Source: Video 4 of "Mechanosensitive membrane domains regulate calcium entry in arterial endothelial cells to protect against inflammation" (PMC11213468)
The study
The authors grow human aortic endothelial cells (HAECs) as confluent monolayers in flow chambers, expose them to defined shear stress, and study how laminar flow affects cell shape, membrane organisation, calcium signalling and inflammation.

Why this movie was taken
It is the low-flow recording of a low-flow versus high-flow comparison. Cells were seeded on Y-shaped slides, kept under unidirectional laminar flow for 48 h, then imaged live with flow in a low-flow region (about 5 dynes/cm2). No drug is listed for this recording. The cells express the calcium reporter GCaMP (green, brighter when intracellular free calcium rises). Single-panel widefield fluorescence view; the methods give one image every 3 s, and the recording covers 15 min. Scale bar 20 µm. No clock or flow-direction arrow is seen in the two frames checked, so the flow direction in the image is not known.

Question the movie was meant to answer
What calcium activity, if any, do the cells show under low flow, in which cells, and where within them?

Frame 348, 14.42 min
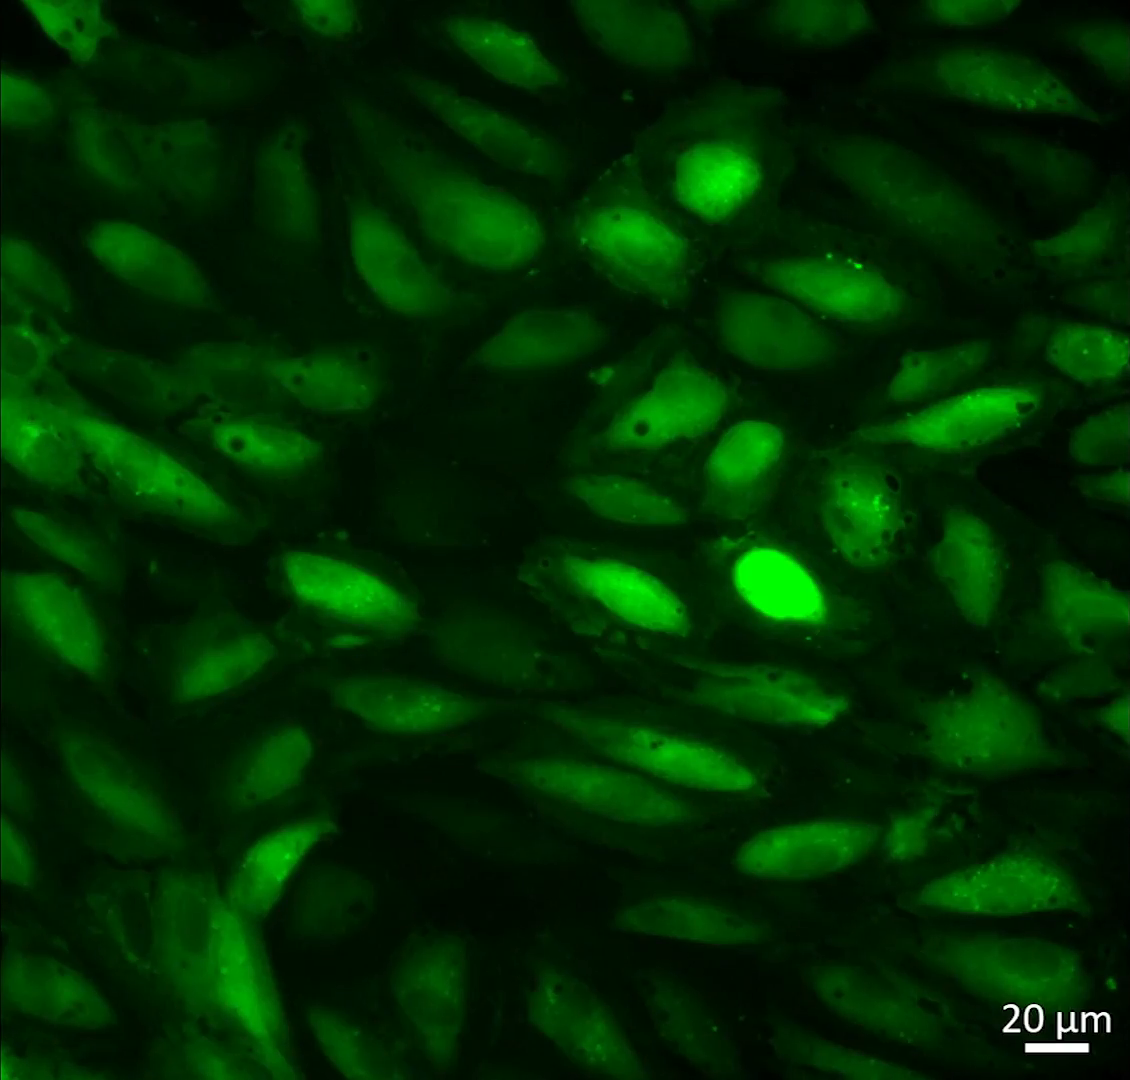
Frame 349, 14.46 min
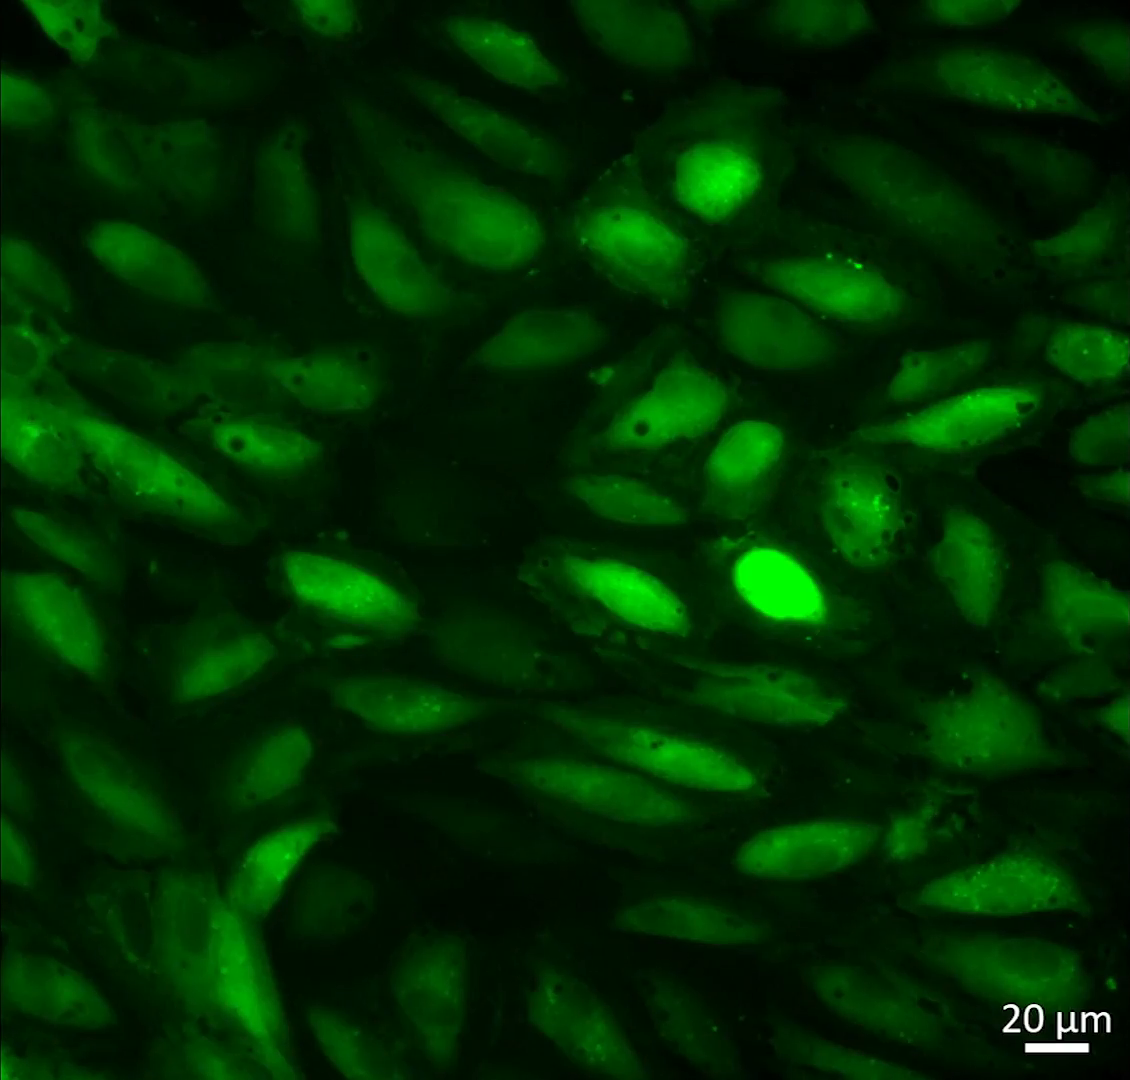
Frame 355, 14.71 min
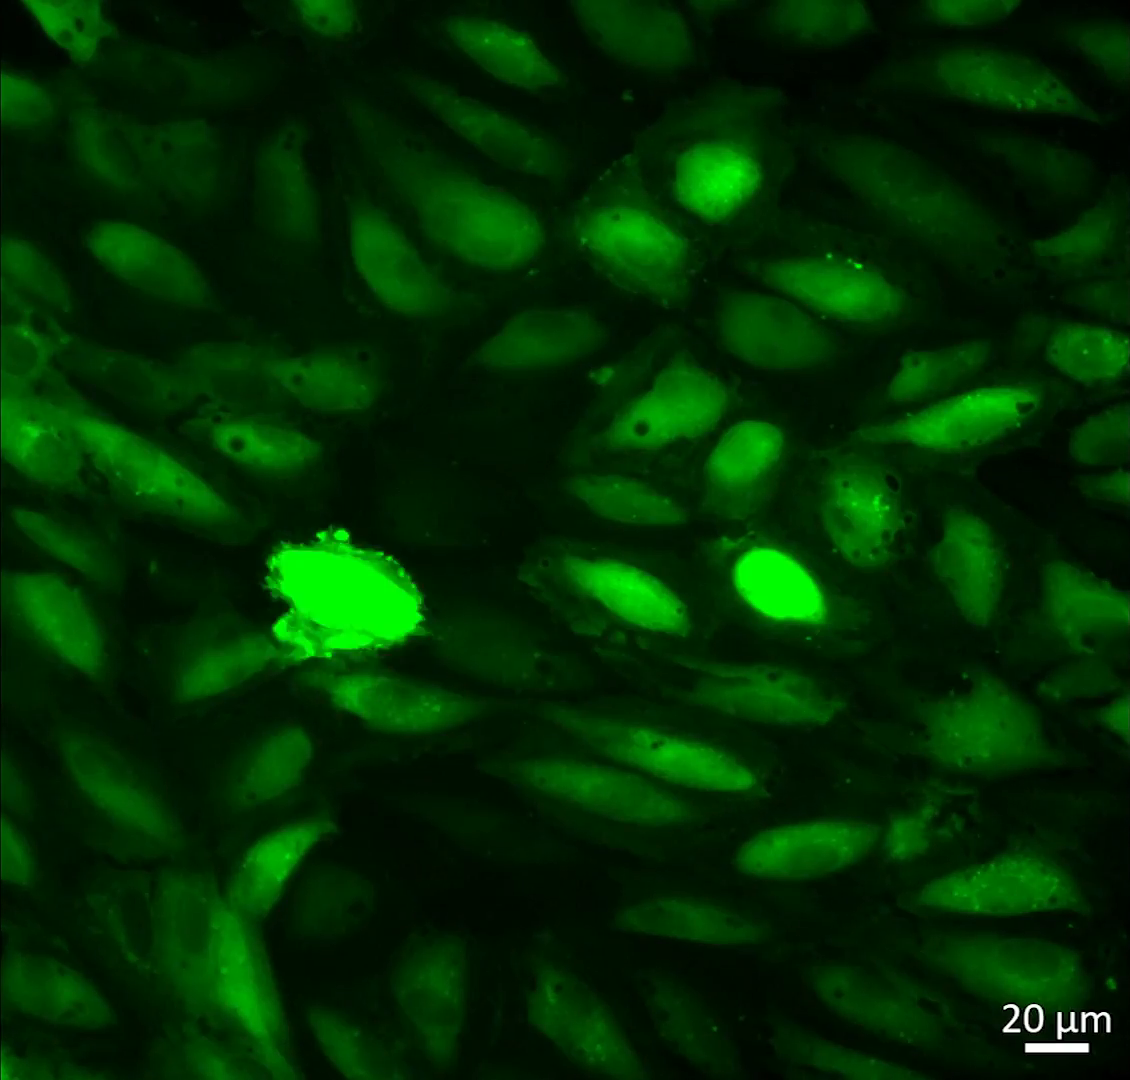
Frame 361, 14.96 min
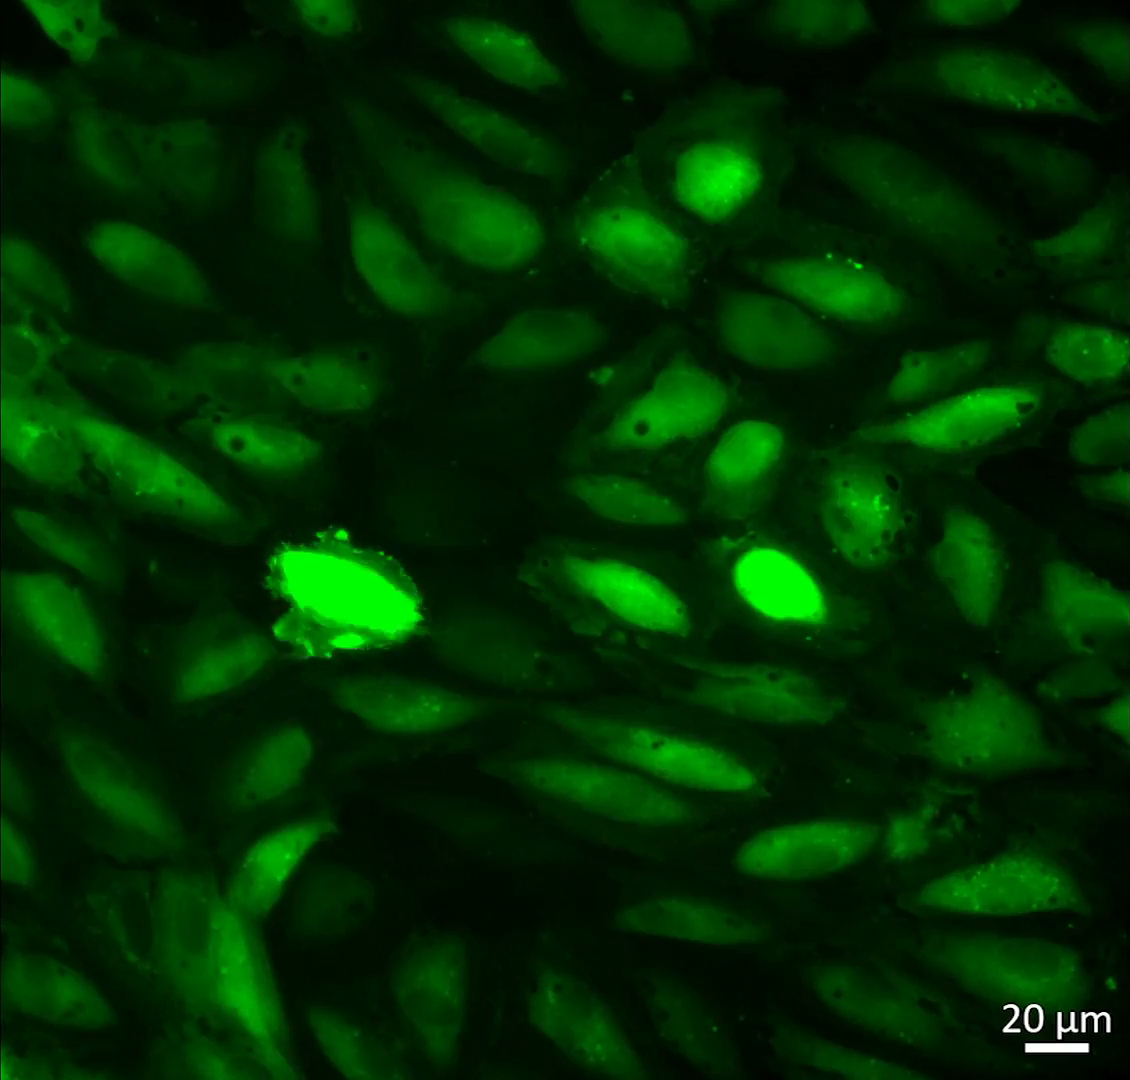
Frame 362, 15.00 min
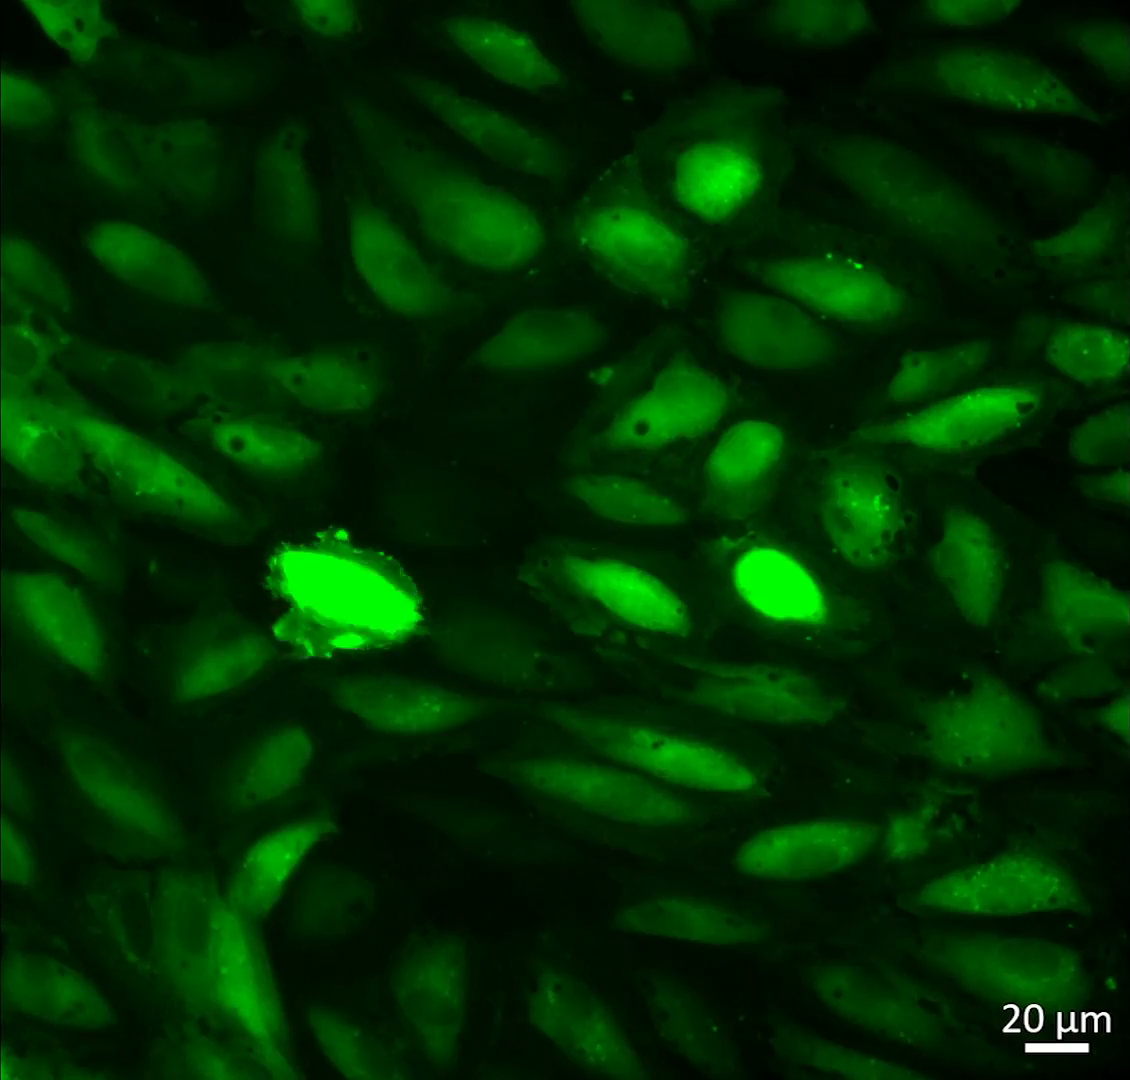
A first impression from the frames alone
A neighbour's calcium rise fills only its facing half and is over before the flooded cell recovers. Seen: when the spindle cell floods, the adjoining cell about doubles its GCaMP signal over its facing 20-25 µm while its far half stays at rest. In the next image, about 15 s later, it is back at rest although the flooded body is still saturated. Equally close areas elsewhere barely brighten, so simple glare is unlikely. Known: calcium, IP3 and ATP can all couple endothelial cells. Inference: the signal crossed at one contact but did not become regenerative in the receiver, so spread stopped within half a cell. A thin lamella of the flooded cell lying over the neighbour is an alternative, but the flooded cell's visible margin lost only about two-fifths of its rise while the neighbour's signal vanished. Which cell fired first is unknown.

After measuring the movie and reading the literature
A flooded cell's neighbour briefly lights at one end
In a single event, one endothelial cell suddenly filled with calcium signal and the end of the cell beside it lit up in the same image only, but whether the first cell caused this could not be tested.

The tests that would settle this claim cannot be run here: the movie has one such flood, no drug, no membrane label and too few images to order the two rises. What can be confirmed is the sight itself, in one event.

In the last half minute of a low-flow recording one aortic endothelial cell fills with GCaMP signal. In the same image the near end of the cell beside it goes from 60.9 to 136.3 and returns to 60.7 in the next, while its far body reads 80.7, 80.9 and 81.2. The flooded cell is still bright then. Each image is held for six frames, so images are about 15 s apart; the event occupies frames 355-360, not 349.

Glare does not explain it: equally distant places on other sides rise by less than three grey levels. Whether all the light is in the neighbour's own cytoplasm is less certain. Its lower-left half-maximum border is unchanged within half a pixel at seven of seven points, and the light disappears while flooded margins keep at least half of their rise. But steepest-slope edges disagree by several pixels at two of the seven points and along the upper border. A control made for this revision gave a weak texture match (0.37; shifted copies reach 0.26) and unequal fold rises, with the gap between the cells rising most. An overlying thin process therefore remains possible, at about one in five.

Linkage in time is favoured, not proved. The near end had been flat for 59 images, and a rough after-the-fact estimate puts coincidence near one in a hundred. Against it, Video 5 had no simultaneous neighbouring pairs among 68 events, and five of five usable bright events in Video 7 left neighbours dark, though neither movie held a lasting flood.

The half-cell limit is also not special. The paper's Fig. 2B shows spikes at one end with the rest of the cell flat, over in roughly 20 s, and Fig. 2C records upstream activity in 23-36% of active cells. Flow is left to right, so this lit end is upstream, a place where activity is also common before alignment. No failed spread is needed to explain its shape; it may equally be a wave caught part-way, or the neighbour may have fired first.

The passages and figures examined do not report this pairing. Fig. 3A pools cells, and Supplemental Fig. 3E shows two adjoining active cells at 3 h without timing. Direct-neighbour responses and failed spread in endothelium are known. What remains new is a single co-occurrence, worth checking in the original 3 s data.

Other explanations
1. Independent end-limited spike coinciding by chance: 0.15. Fig. 2B shows spikes confined to one end and over in roughly 20 s while the rest of the cell is flat, so half-cell confinement needs no failed spread. Flow is stated to be left to right, making the lit end upstream; that is weak evidence against, since upstream activity occurs in 23-36% of active cells in Fig. 2C and is common before alignment (Supplemental Fig. 3D).
2. Overlying lamella of the flooded cell, or of a third cell: 0.2. For: the lit dim band joins the two cells, unequal fold rises, imperfect upper edge. Against: complete loss in one image while visible flooded margins stay bright; lower-left border match.
3. Video coding fault around the saturated cell: 0.07. Against: smooth, stable over six frames, anatomical.
4. Glare: 0.02. 
Within the best reading, a full wave caught part-way, and the neighbour firing first, are both open: one image cannot decide.

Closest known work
Nearest: the source, PMC11213468 (opened): one-end spikes with the rest of the cell flat. Left as new: one such spike in the same image as a neighbour's whole-cell flood.
PMC13738708 (opened; only abstract-length text): laser injury of one endothelial cell gives a carbenoxolone-sensitive first-ring response and an ATP-dependent wave over about 50 cells. Same: loaded cell plus direct neighbour. Differs: imposed injury, wide spread; no half-cell limit in that text.
PMC3531288 (opened, passages): stimulated endothelial networks where waves fail at junctions because resting neighbours drain calcium; isolated single firings also noted. Differs: whole-cell scale, imposed stimulus.
PMC12243451 (opened, passages): IP3 waves pass between endothelial cells regeneratively, without gap-junction diffusion. Differs: propagates.
PMC4300085 and PMC5317010 (search openings only): abortive intracellular waves in a model; spikes confined to neighbouring cells in fly discs.

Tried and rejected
Dropped after the self-check: the claim that extension and near body brighten by the same factor (raw 2.1 and 2.3, but 3.9 and 2.8 after background subtraction) and the earlier texture correlation of 0.65, which falls to 0.28-0.39 over a wider body area with and without erosion. A flicker near the same end in image 8 (+15 grey levels) does not overlap the image-60 rise and was not used. The secondary-patch count for Video 4 was swamped by the saturated fringe. In Video 6, whole-field detections included drawn overlays, and in Video 7 arrow fragments were masked. Video 10 detections were not examined further.

